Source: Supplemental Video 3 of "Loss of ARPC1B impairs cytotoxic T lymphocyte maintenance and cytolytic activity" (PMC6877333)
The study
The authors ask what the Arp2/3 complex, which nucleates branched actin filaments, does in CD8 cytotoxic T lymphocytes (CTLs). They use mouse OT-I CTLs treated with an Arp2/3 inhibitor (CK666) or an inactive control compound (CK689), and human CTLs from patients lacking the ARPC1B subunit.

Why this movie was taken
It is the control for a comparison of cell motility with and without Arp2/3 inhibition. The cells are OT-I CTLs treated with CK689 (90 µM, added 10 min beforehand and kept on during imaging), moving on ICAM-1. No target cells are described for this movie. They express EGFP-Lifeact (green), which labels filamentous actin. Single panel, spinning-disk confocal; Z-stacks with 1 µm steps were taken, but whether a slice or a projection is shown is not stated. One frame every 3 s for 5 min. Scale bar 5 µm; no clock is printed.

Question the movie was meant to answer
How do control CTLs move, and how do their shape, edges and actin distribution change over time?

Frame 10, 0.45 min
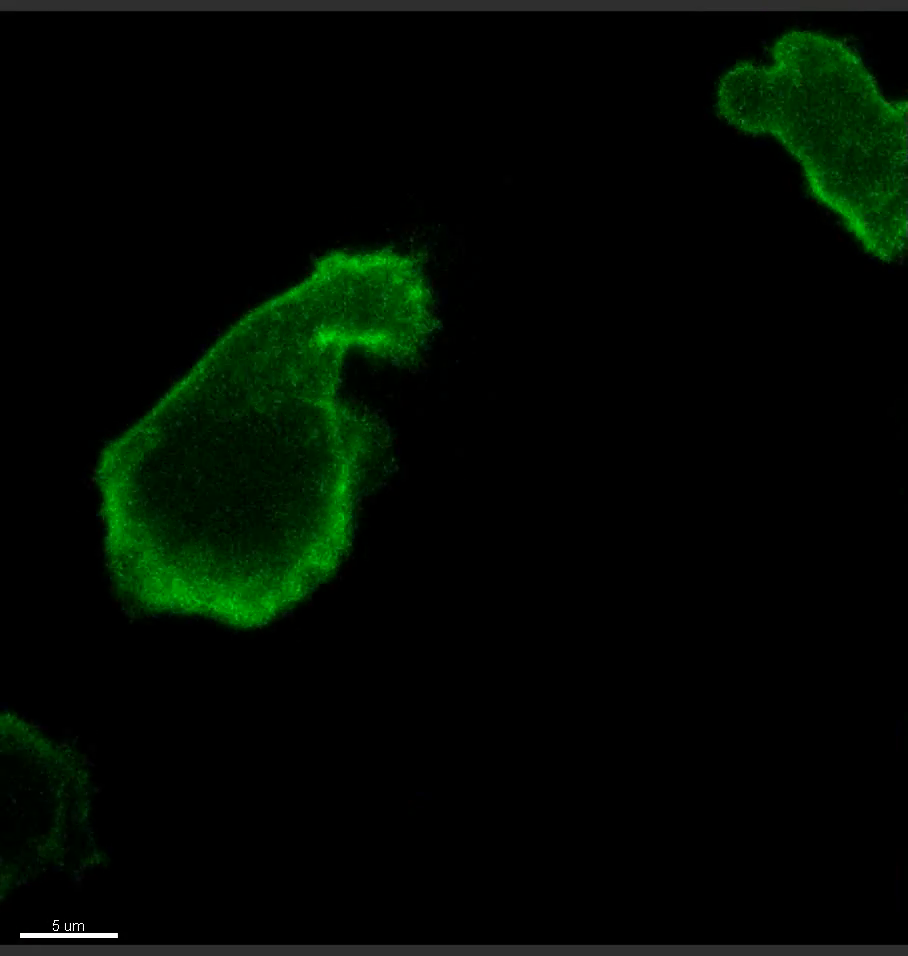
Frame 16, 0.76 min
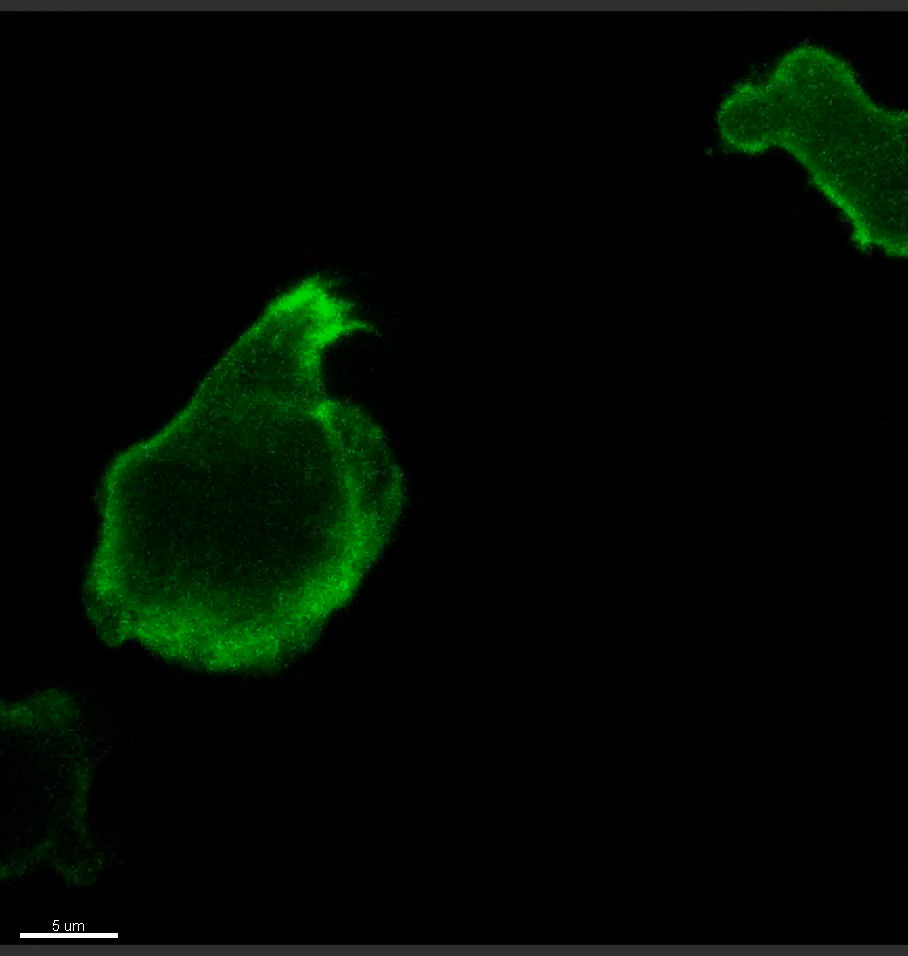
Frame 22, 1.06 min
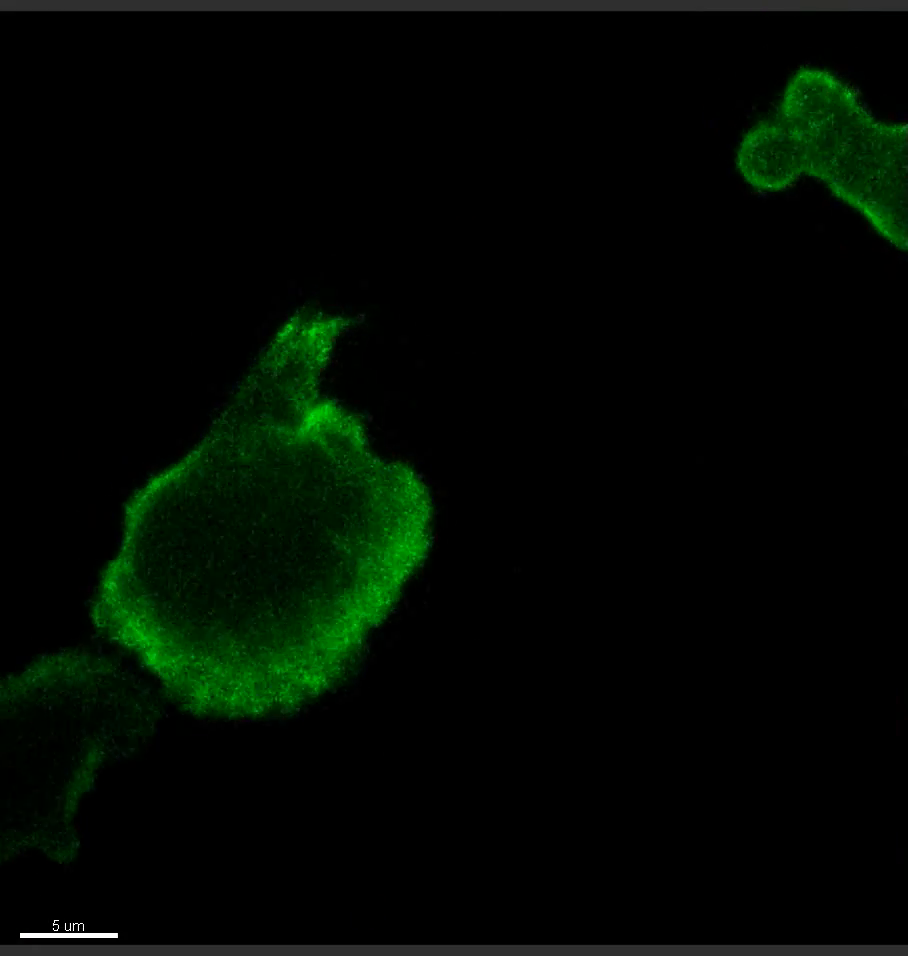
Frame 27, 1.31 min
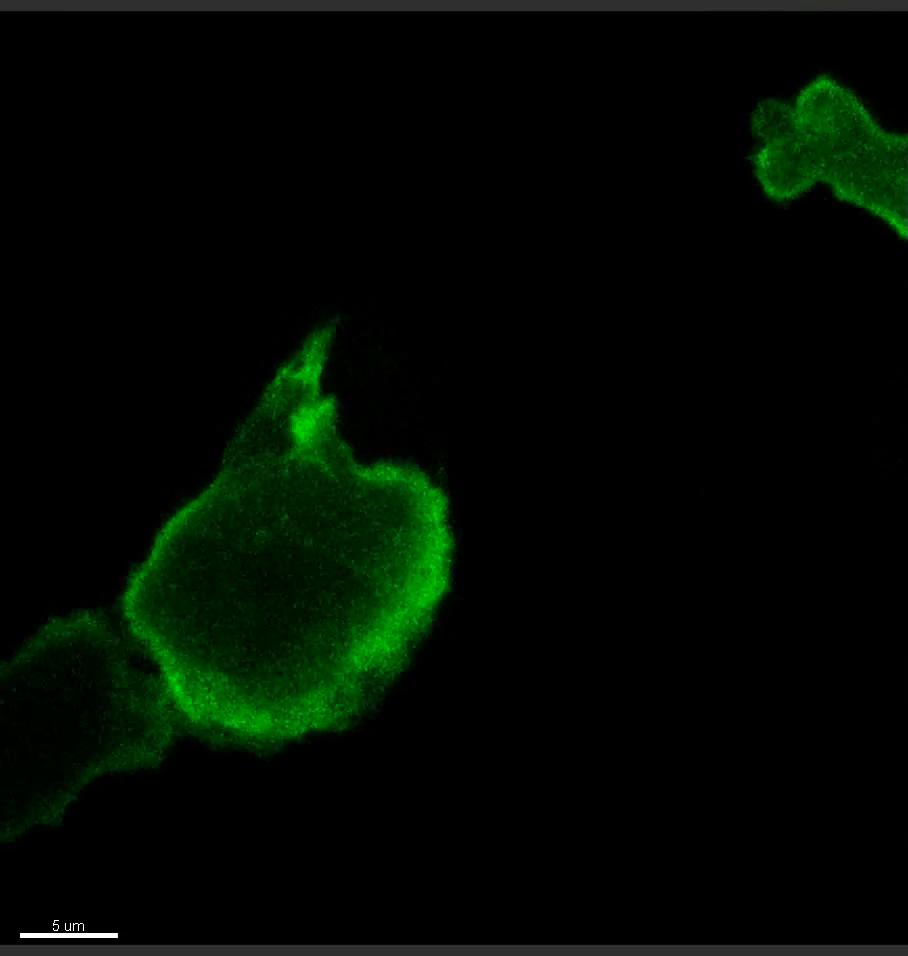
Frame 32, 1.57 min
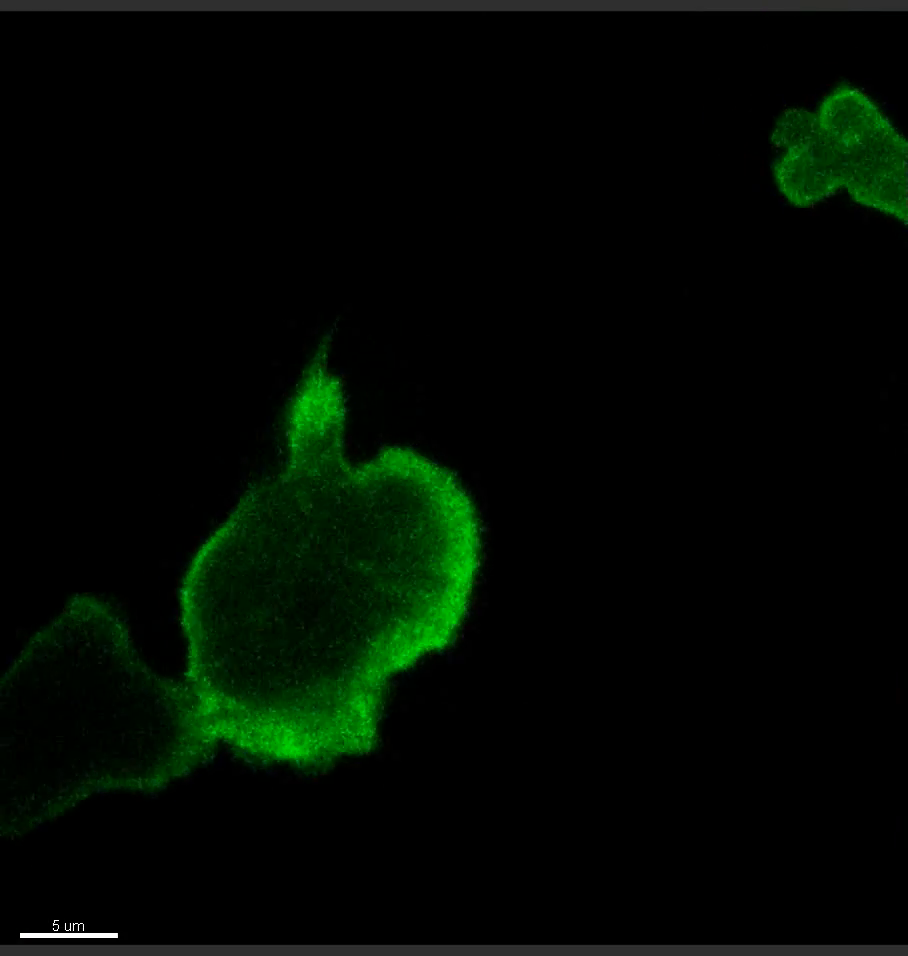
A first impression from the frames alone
The CTL reverses by handing the lead to a side lamellipodium; the old front becomes the uropod and the old tail is overtaken. Seen: a thin side sheet near the waist matures into a second F-actin-rich front and competes with the original one. It then draws level with the old tail tip. The original front lobe stalls, its dense band breaks into patches, and it is pulled in as a compact actin-rich rear. Known: T cells can repolarise, and a U-turn by steering the existing front is an alternative way to reverse. Inference: front and rear are swappable states here, and the winner may be the front that keeps continuous branched assembly. The unusual part is that the tail itself does not turn into a front: a flank does, beside the tail and past it, while the body keeps moving.

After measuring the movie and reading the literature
Killer T cell U-turns by widening its front
In one movie, one crawling mouse killer T cell turned around in about two and a half minutes: a thin side sheet joined its front into a wide arc, the arc split, the side half led, and the original front half became the new trailing end.

Limits first: this is one reversal in one cell (1 of 1 scored; 0 of 4 other movies, three of which show target engagement). No marker for myosin, uropod, Rac or Arp2/3 is present and no Z-stack is released, so mechanism and true rear identity could not be tested.

What is seen. The control CTL first crawls down the frame. A small Lifeact-poor sheet already bulges from its right waist at frame 1 and widens through frame 16, slightly earlier than the first reader stated. It has its own velocity peak until about frame 14, after which the slower gap between it and the main front disappears. By frames 20-24 flank and front advance as one arc. At frames 26-30 a notch splits the arc. The old limb creeps forward until frame 38, narrows, becomes patchy, then retracts and ends as a compact bright trailing end. Heading rotates by about 168 degrees over frames 16-61 without stopping. The new front draws level with the old tail between frames 43 and 46, and the tail is folded onto its side by frame 52.

So the observation holds, but 'handing the lead' to a separate front is only partly right: the second front fuses with the first before splitting from it. This looks like a U-turn by broadening, splitting and loss of one limb.

Measurements against my reading. The sheet is distinct in frames 4-12. The old-front sector rebounds from 2 to 41 µm2/min at frame 28. Old-front Lifeact falls, then recovers to 103 while losing, giving mixed support for the branched-assembly idea. The tail lobe swells with local outward velocity at about frames 33-37 and merges with the new front at 44-51, so a late contribution of the tail is not excluded.

A neighbouring cell touches the old front at frames 22-39 and both retreat afterwards. The sheet preceded contact, with an 11 µm gap, and heading shifted before touch. Contact therefore probably did not start the turn, but may have helped the old limb lose. The CK666 cell does not reverse, but n = 1. The same control cell makes a milder flank-led turn later.

The paper reports only ruffling lamellipodia and speed. The elements are known in neutrophil-like cells: flank-led continuous turns (PMC10553818), late-stalling losers, steered U-turns and fewer turns under CK-666. What is left is one CTL example with an unusual fate of the old tail. Nine searches of openly licensed papers cannot exclude an earlier account.

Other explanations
1. Independent second front replaces the old one (the first reader's reading). For: Lifeact-poor sheet with its own velocity peak to about frame 14. Against: fusion into one advancing arc before the split and continuous rotation. About 20%.
2. Contact with the dim neighbouring cell starts the reversal. For: contact at frames 22-39; the old lobe narrows then; both retreat afterwards, neighbour tip x = 12.6 to 7.5 µm over frames 40-61. Against: sheet present at frame 1 with an 11 µm gap, heading already shifting at frames 16-19 with a 1-3 µm gap. About 5% as initiator; about 40% as a contributor to loss of the old limb, which overlaps the best explanation. Sensing before visible contact is not excluded.
3. Focus or projection effect, such as a dorsal ruffle seen as a flank front; slice or projection is not stated. Against: the whole outline is carried away (old-front tip moves back 9 µm). About 5% for the reversal; it could still affect how the tail appears to be overrun.
4. Old tail turns into, or adds to, the front. For: local outward velocity and swelling near the tail lobe and cleft at about frames 33-37 (a check kymograph), and the lobe merges with the front at frames 44-51. Against: the flank limb was advancing much earlier and the tail tip stays at y about 18.5 µm at frames 40-46. As the driver it is unlikely (under 5%, counted within rival 1); as a late contribution it is not excluded.

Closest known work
PMC10553818 (nearest; opened, passages): HL-60 cells with opto-PI3K at a lateral edge turn towards it; flanks are the sensitive region, backs are insensitive; turns are continuous, and back stimulation can give a U-turn. Same: flank leads, no stop. Differs: induced, neutrophil-like; fate of old front and tail not described in the passages read.
PMC10150694 (opened, passages): split neutrophil fronts compete; the loser advances more slowly, stalls late and retracts, myosin arriving after the decision. Same: late stall of the loser. Differs: channels, imposed obstacle.
PMC8595366 (opened, passages): polarised neutrophils often steer the original front through a U-turn; strongly polarised rears resist reversal. Differs: 1D channels.
PMC5614560 (opened, passages): lamellar pseudopods accompany HL-60 turning and CK-666 lowers turn rate (2.73 to 1.15 turns/min by one method), largely anticipating the proposed CK666 test.
PMC7028084 (opened, passages): Arp3 knockdown in T cells disrupts lamellipodia and gives blebbing.
PMC4398973 and PMC2928276 (abstracts only): contact inhibition in hemocytes; multi-lamellipodial T cells after TCR activation.
Left as new: only the sequence in one CTL of old front becoming trailing end while the old tail is folded into the flank.

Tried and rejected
First segmentation merged the dim neighbour (area up to 261 µm2); redone with a gradient watershed, area 177-220 µm2 over frames 1-62. Neighbour contact as initiator: rejected by timing, kept as contributor. Saturation: the near-constant saturated fraction matches the scale bar. Video 4 speed spike and area jump from about frame 89 are treated as merging with another cell, not motion. Sector measures mix old tail with new front at frames 31-37, so the gain in the upper sector cannot be assigned. The topmost mask point includes the thin retraction fibre before about frame 38, so tail-tip withdrawal in frames 28-37 is not cleanly measured; an earlier draft's flat statement that the tail does not protrude was too strong. An earlier draft also gave the turn as 180 degrees over frames 16-61; the measured value is about 168 (193 from frame 10).

